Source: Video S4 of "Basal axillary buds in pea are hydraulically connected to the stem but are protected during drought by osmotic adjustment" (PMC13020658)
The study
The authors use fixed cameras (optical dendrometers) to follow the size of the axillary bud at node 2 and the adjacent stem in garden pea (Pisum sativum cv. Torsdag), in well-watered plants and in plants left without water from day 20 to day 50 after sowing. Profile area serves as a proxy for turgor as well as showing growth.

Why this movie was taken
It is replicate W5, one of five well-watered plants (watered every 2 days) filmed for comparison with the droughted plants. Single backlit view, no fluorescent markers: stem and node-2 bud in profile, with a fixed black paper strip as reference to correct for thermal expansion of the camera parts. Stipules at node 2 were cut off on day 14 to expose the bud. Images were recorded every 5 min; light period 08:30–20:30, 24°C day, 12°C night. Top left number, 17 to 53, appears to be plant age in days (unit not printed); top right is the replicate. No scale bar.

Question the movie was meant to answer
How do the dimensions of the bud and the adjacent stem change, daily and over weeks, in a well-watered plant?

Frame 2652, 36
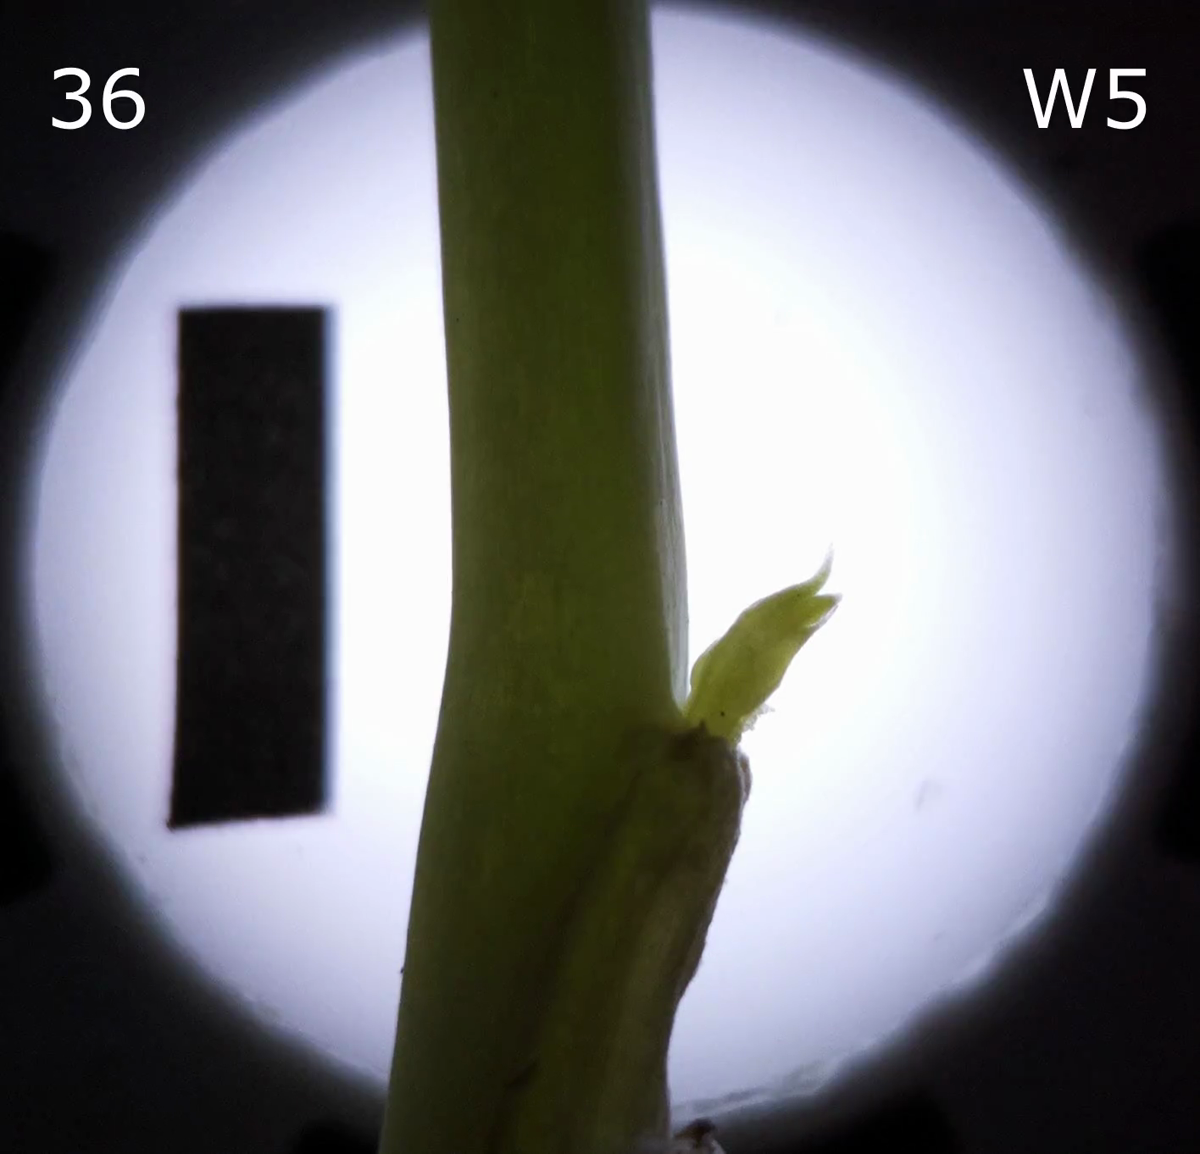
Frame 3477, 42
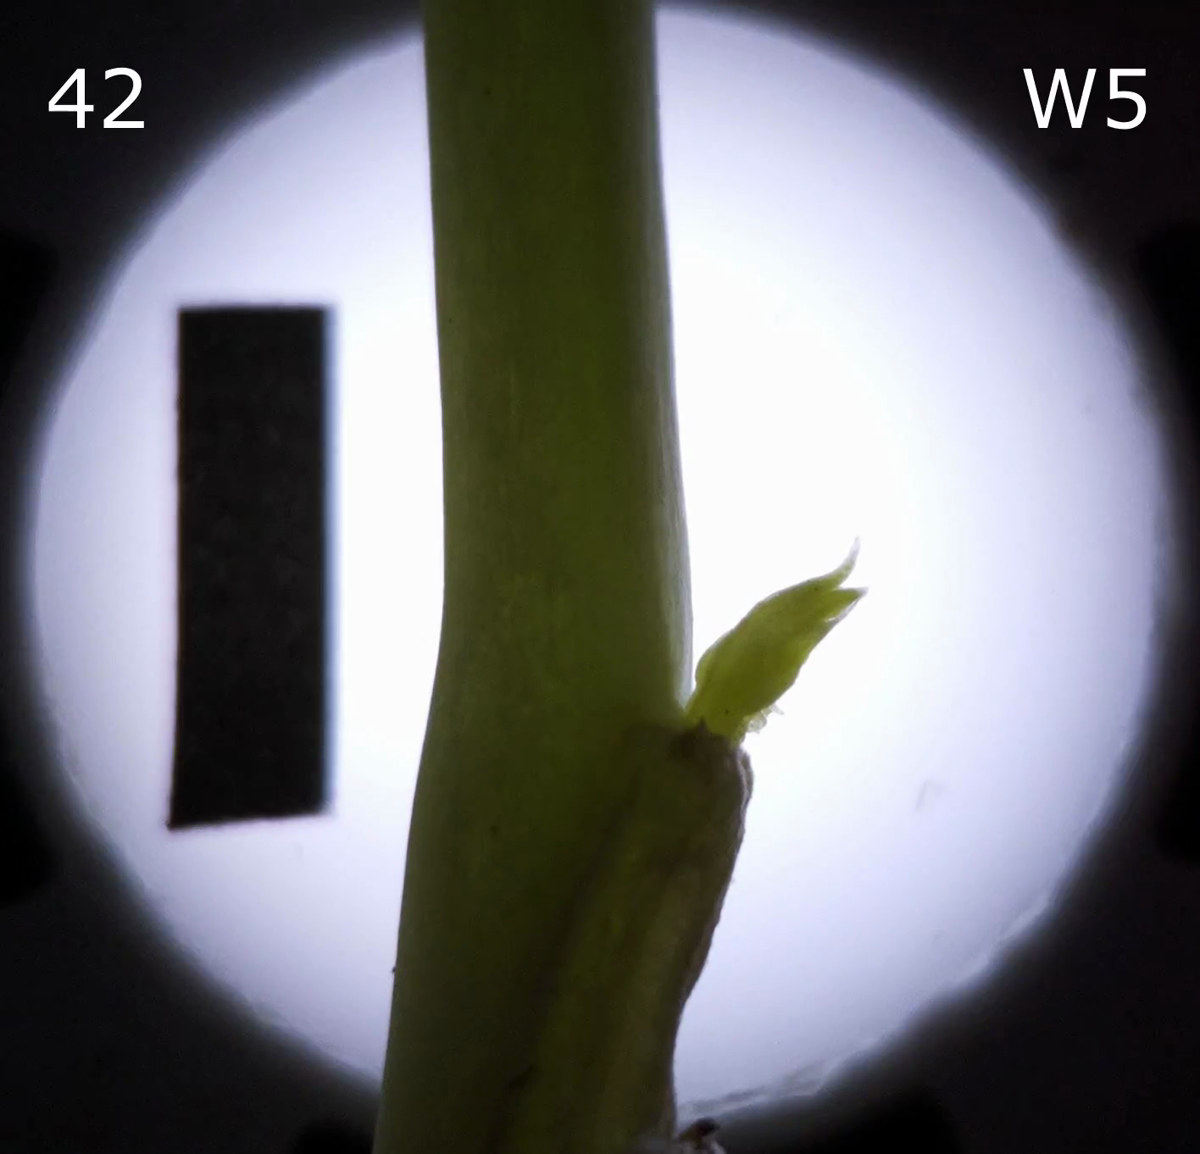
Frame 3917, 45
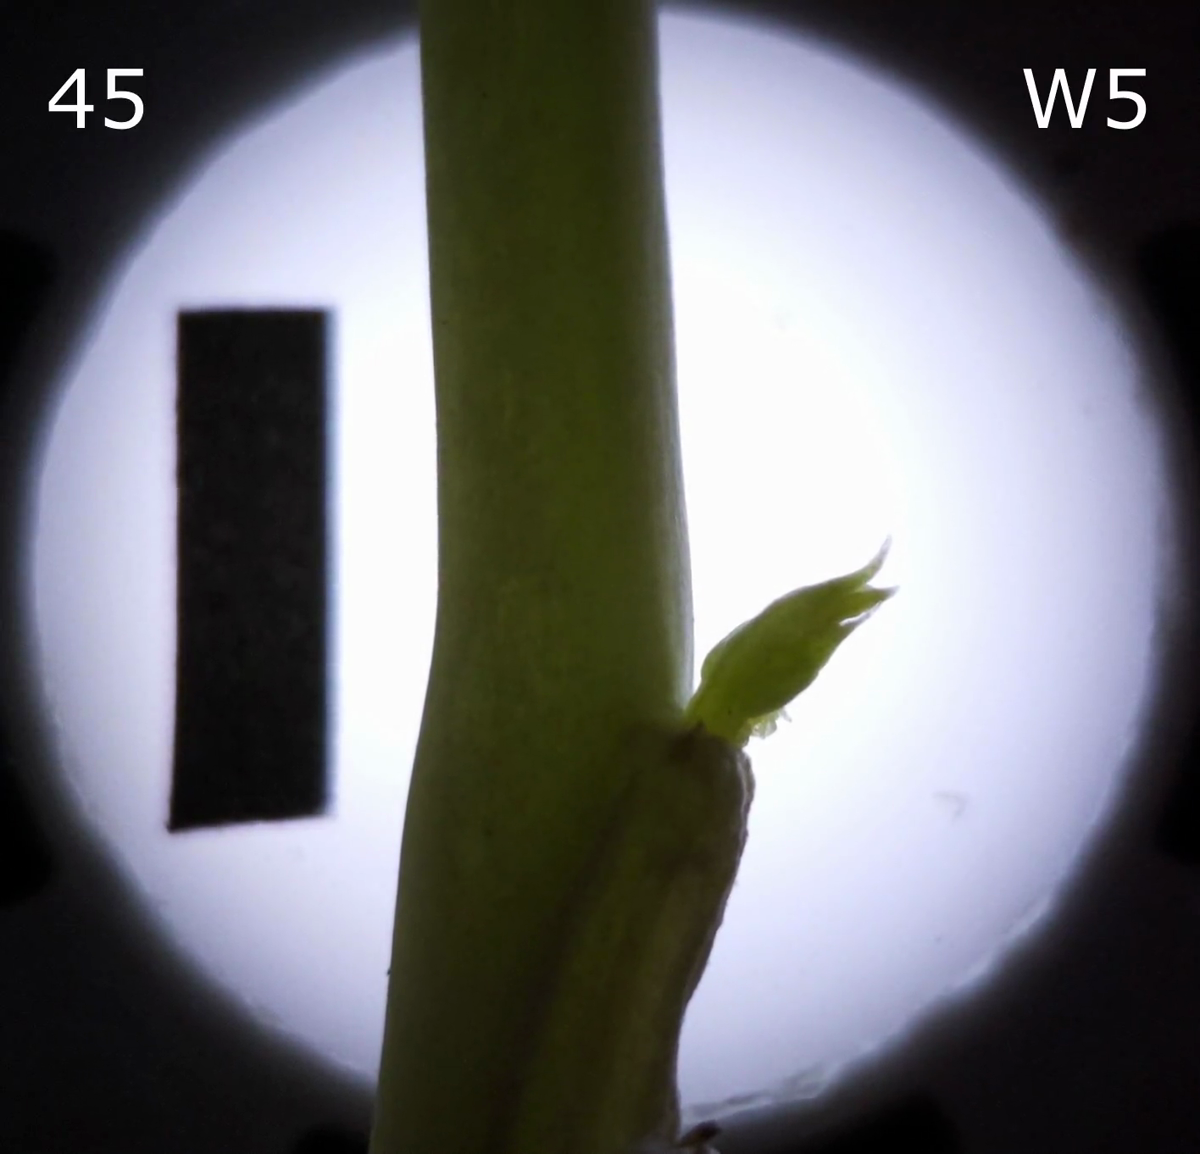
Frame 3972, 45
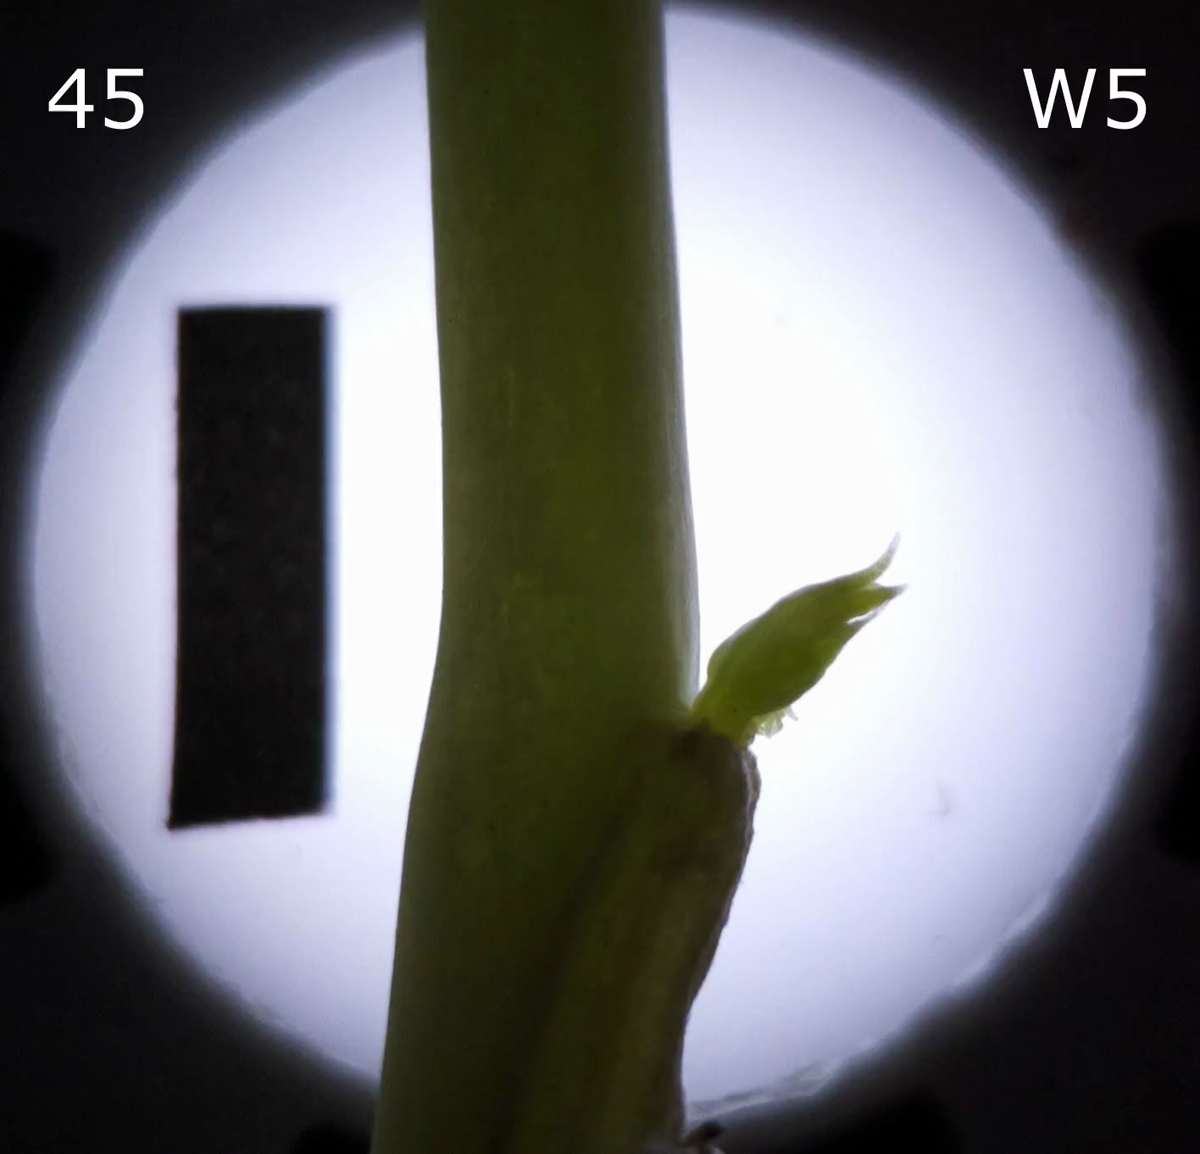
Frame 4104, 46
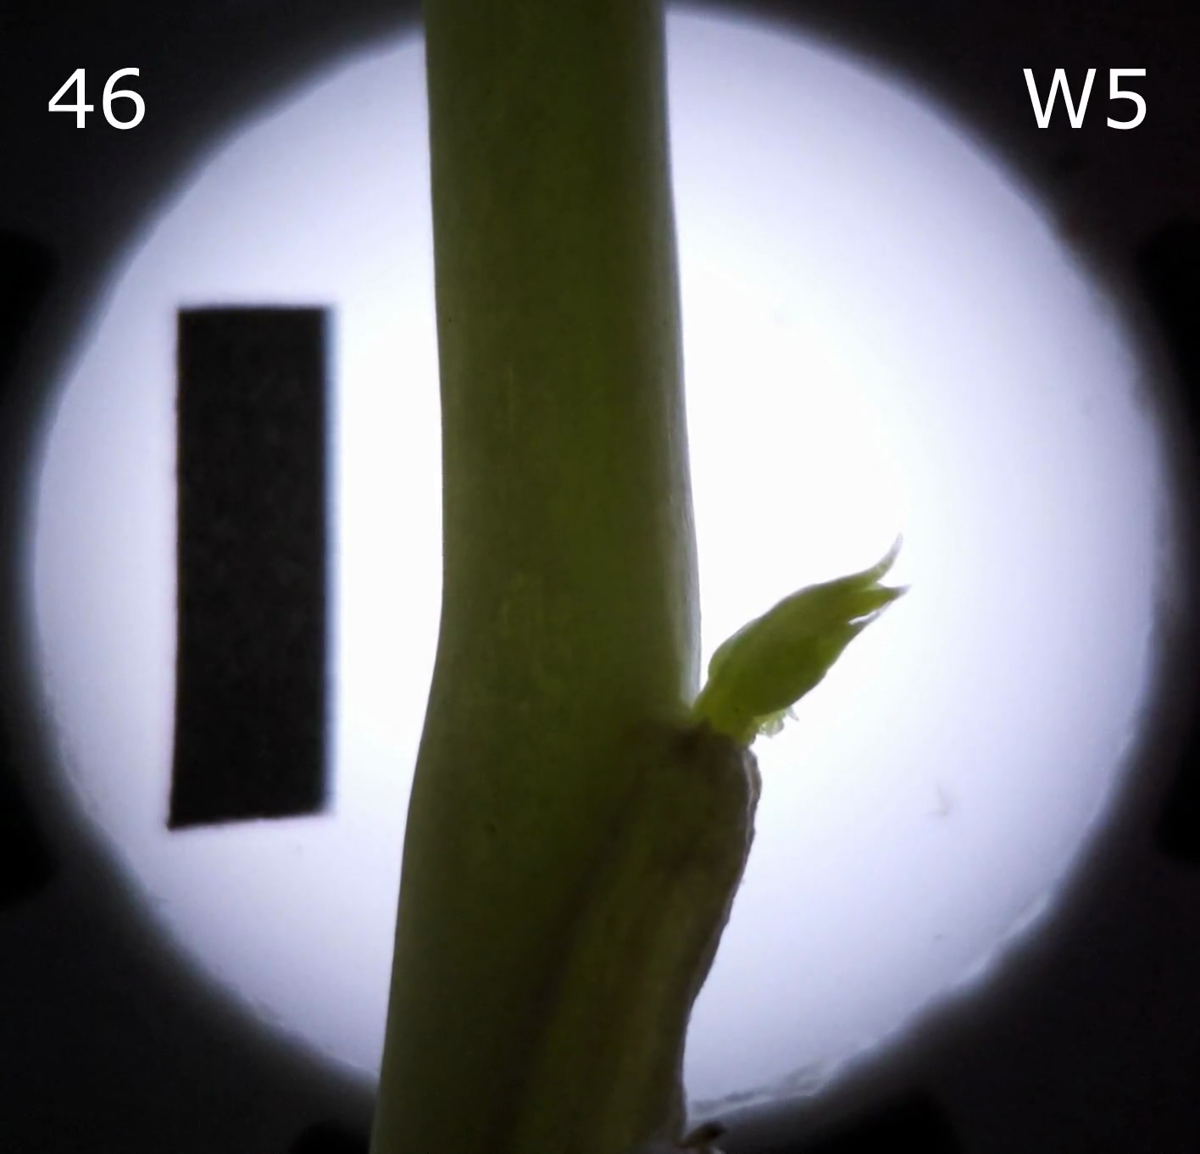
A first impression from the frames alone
Bud expansion and stem thickening speed up together near day 38 and slow together by days 43-45. Seen: after about three weeks of near-dormancy the bud lengthens and broadens from days 37-38. The stem also widens faster from about day 38, with both flanks moving outward, which a lean cannot produce. Both organs nearly plateau by day 45. Known: apical auxin and competition for sugars normally set bud growth against main-shoot growth, and a shared sugar supply can feed both. Inference: a plant-wide change, such as a temporary surplus of sugar around flowering or slower apical elongation followed by pod demand, opened and then closed a growth window in both organs. Competition between stem and bud alone would not predict growth in step.

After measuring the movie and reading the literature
Late bud and stem growth spurt coincide once
In one watered pea plant a resting side bud and the stem beside it both grew faster for about a week; bud and stem also start to speed up within days of each other in the other watered plants where both could be seen, but drought separates them, the cause is untested, and one day of this movie is almost certainly a near copy of the day before.

Untested first: nothing in these movies records flowers, pods or sugar, so the proposed cause cannot be tested, and joint slowing is visible in only one plant.

What is seen in W5 is partly as described. Corrected with the paper strip, stem widening rises from 0.25 %/d (days 20-36) to 0.78 (37-40) and 1.13 (43-44), then falls to 0.24 (45-53). The bud goes from about zero to 1.9, 7.2 and then 1.1 %/d. The strip is steady and the flanks move apart, so the thickening is real. The bud slows rather than stops, gaining a further 9.6% after day 45, and it makes one burst where the stem rises smoothly.

The footage labelled day 41 is almost certainly a near copy of day 40: 15 of 15 sampled frames match day 40 best, closer than on any of 35 other days, and both organs step at the two label changes. Fine texture is not identical. The true day 41 is missing, so the pause and step around it are not biology. None of five other movies shows this on day 41.

Does it repeat? In 4 of 4 watered plants where both could be judged, including W5, bud outgrowth begins within about 4 days of the stem reaching half its peak rate. Same-day rates correlate positively in 5 of 5 watered plants, with few days in most. This speaks for some shared timing, and against my first view that the overlap was mere coincidence. But the agreement across plants leans on one late plant. Against coupling, droughted buds grew while stems shrank in 5 of 5 plants in the paper's Fig. 2, and in D3, the only droughted movie opened (rho 0.04). Stem growth fades at a similar age in 5 of 5 watered plants, days 43-47, though starts differ by up to 12 days, so its end follows age rather than the bud.

I infer that both organs are loosely timed by plant development in watered plants (about 55%), with W5 running late; coincidence remains possible (25%). Flowering as the opener is weakened because W1-W3 open well before flowering is reported; a sugar signal stays untested.

The nearest paper is the source itself. It reports sporadic bud growth and the stem plateau near day 44, omits W5 from Fig. 1, and plots it in Fig. S1, which could not be displayed. Figs 3 and 4 were not opened. What is left is modest: a timing match in few plants, and a warning about day 41 in this movie.

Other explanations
Coincidence of a sporadic bud burst with the normal stem phase (about 25%): for, sporadic bursts in watered and droughted plants and separation in drought; against, positive rate correlations in 5 of 5 watered plants and near-coincident starts in 4 of 4.
Sugar surplus around flowering, closed by pods, as first proposed (about 12%): for, W5's burst at about day 40-41 on the paper's axis is nearest to flowering, and stem growth ends at similar ages in 5 of 5. Against as a flowering effect, W1-W3 start at about day 26-28 on that axis while flowering is reported in the last week before rehydration, written about droughted plants. Sugar itself was not measured.
Shared water status (about 7%): for, negligible bud-stem lag in the daily cycle (paper) and, in D3 on rehydration, stem +4.7% and bud +16% then +24%. Against, no genuine shrinkage before W5's burst; but the true day 41 is missing, so a brief event cannot be excluded.
Magnification, lean or splice as the whole effect (about 1%): strip steady, flanks move apart, growth continues within days 39-40 and 42-44.

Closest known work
PMC13020658 (source, opened): nearest. Same plants, same bud and stem areas, sporadic bud growth, sustained outgrowth from about day 28, stem plateau near day 44. Left as new: the match of W5's late bud burst with its late stem phase, the rate correlations, and the near-copy day 41 in Video S4; but Fig. S1 probably shows W5's curves.
PMC5671643 (opened, keyword passages): argues that an elongating stem inhibits buds; this movie shows radial thickening of an old basal stem, so it does not test that theory.
PMC10231355 (opened, keyword passages): pea bud release versus sustained growth with sugar, cytokinin and gibberellin roles, after decapitation; stem thickening not found in the passages read.
PMC11641904, PMC4986866 (not opened, abstracts only): sugar and bud outgrowth.
Five searches showed no paper measuring bud outgrowth and stem thickening rates together in pea; this is a limited search.

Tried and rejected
My first version said that bud bursts in W2 and W3 precede the stem peak by a week or more; withdrawn, because those buds leave the measured field after day 28 and their true peaks are unseen. It also said that W5 rates track only inside the window; withdrawn, because days 46-53 give rho 0.83 (n=8). A water shortage on day 41 triggering the burst: the apparent shrinkage is near-copied footage. Exact pixel duplication: not shown; only every 9th frame is available. First all-movie similarity script gave no output and was replaced. W1 has isolated width-detection spikes, reduced by medians. W4 bud area unusable after day 23. W5 lag scan is highest at lag 0 (0.49) but also 0.42 at +3 d, so lag is not resolved. Alignment to flower and pod dates, depodding and sucrose feeding: cannot be done from these data.

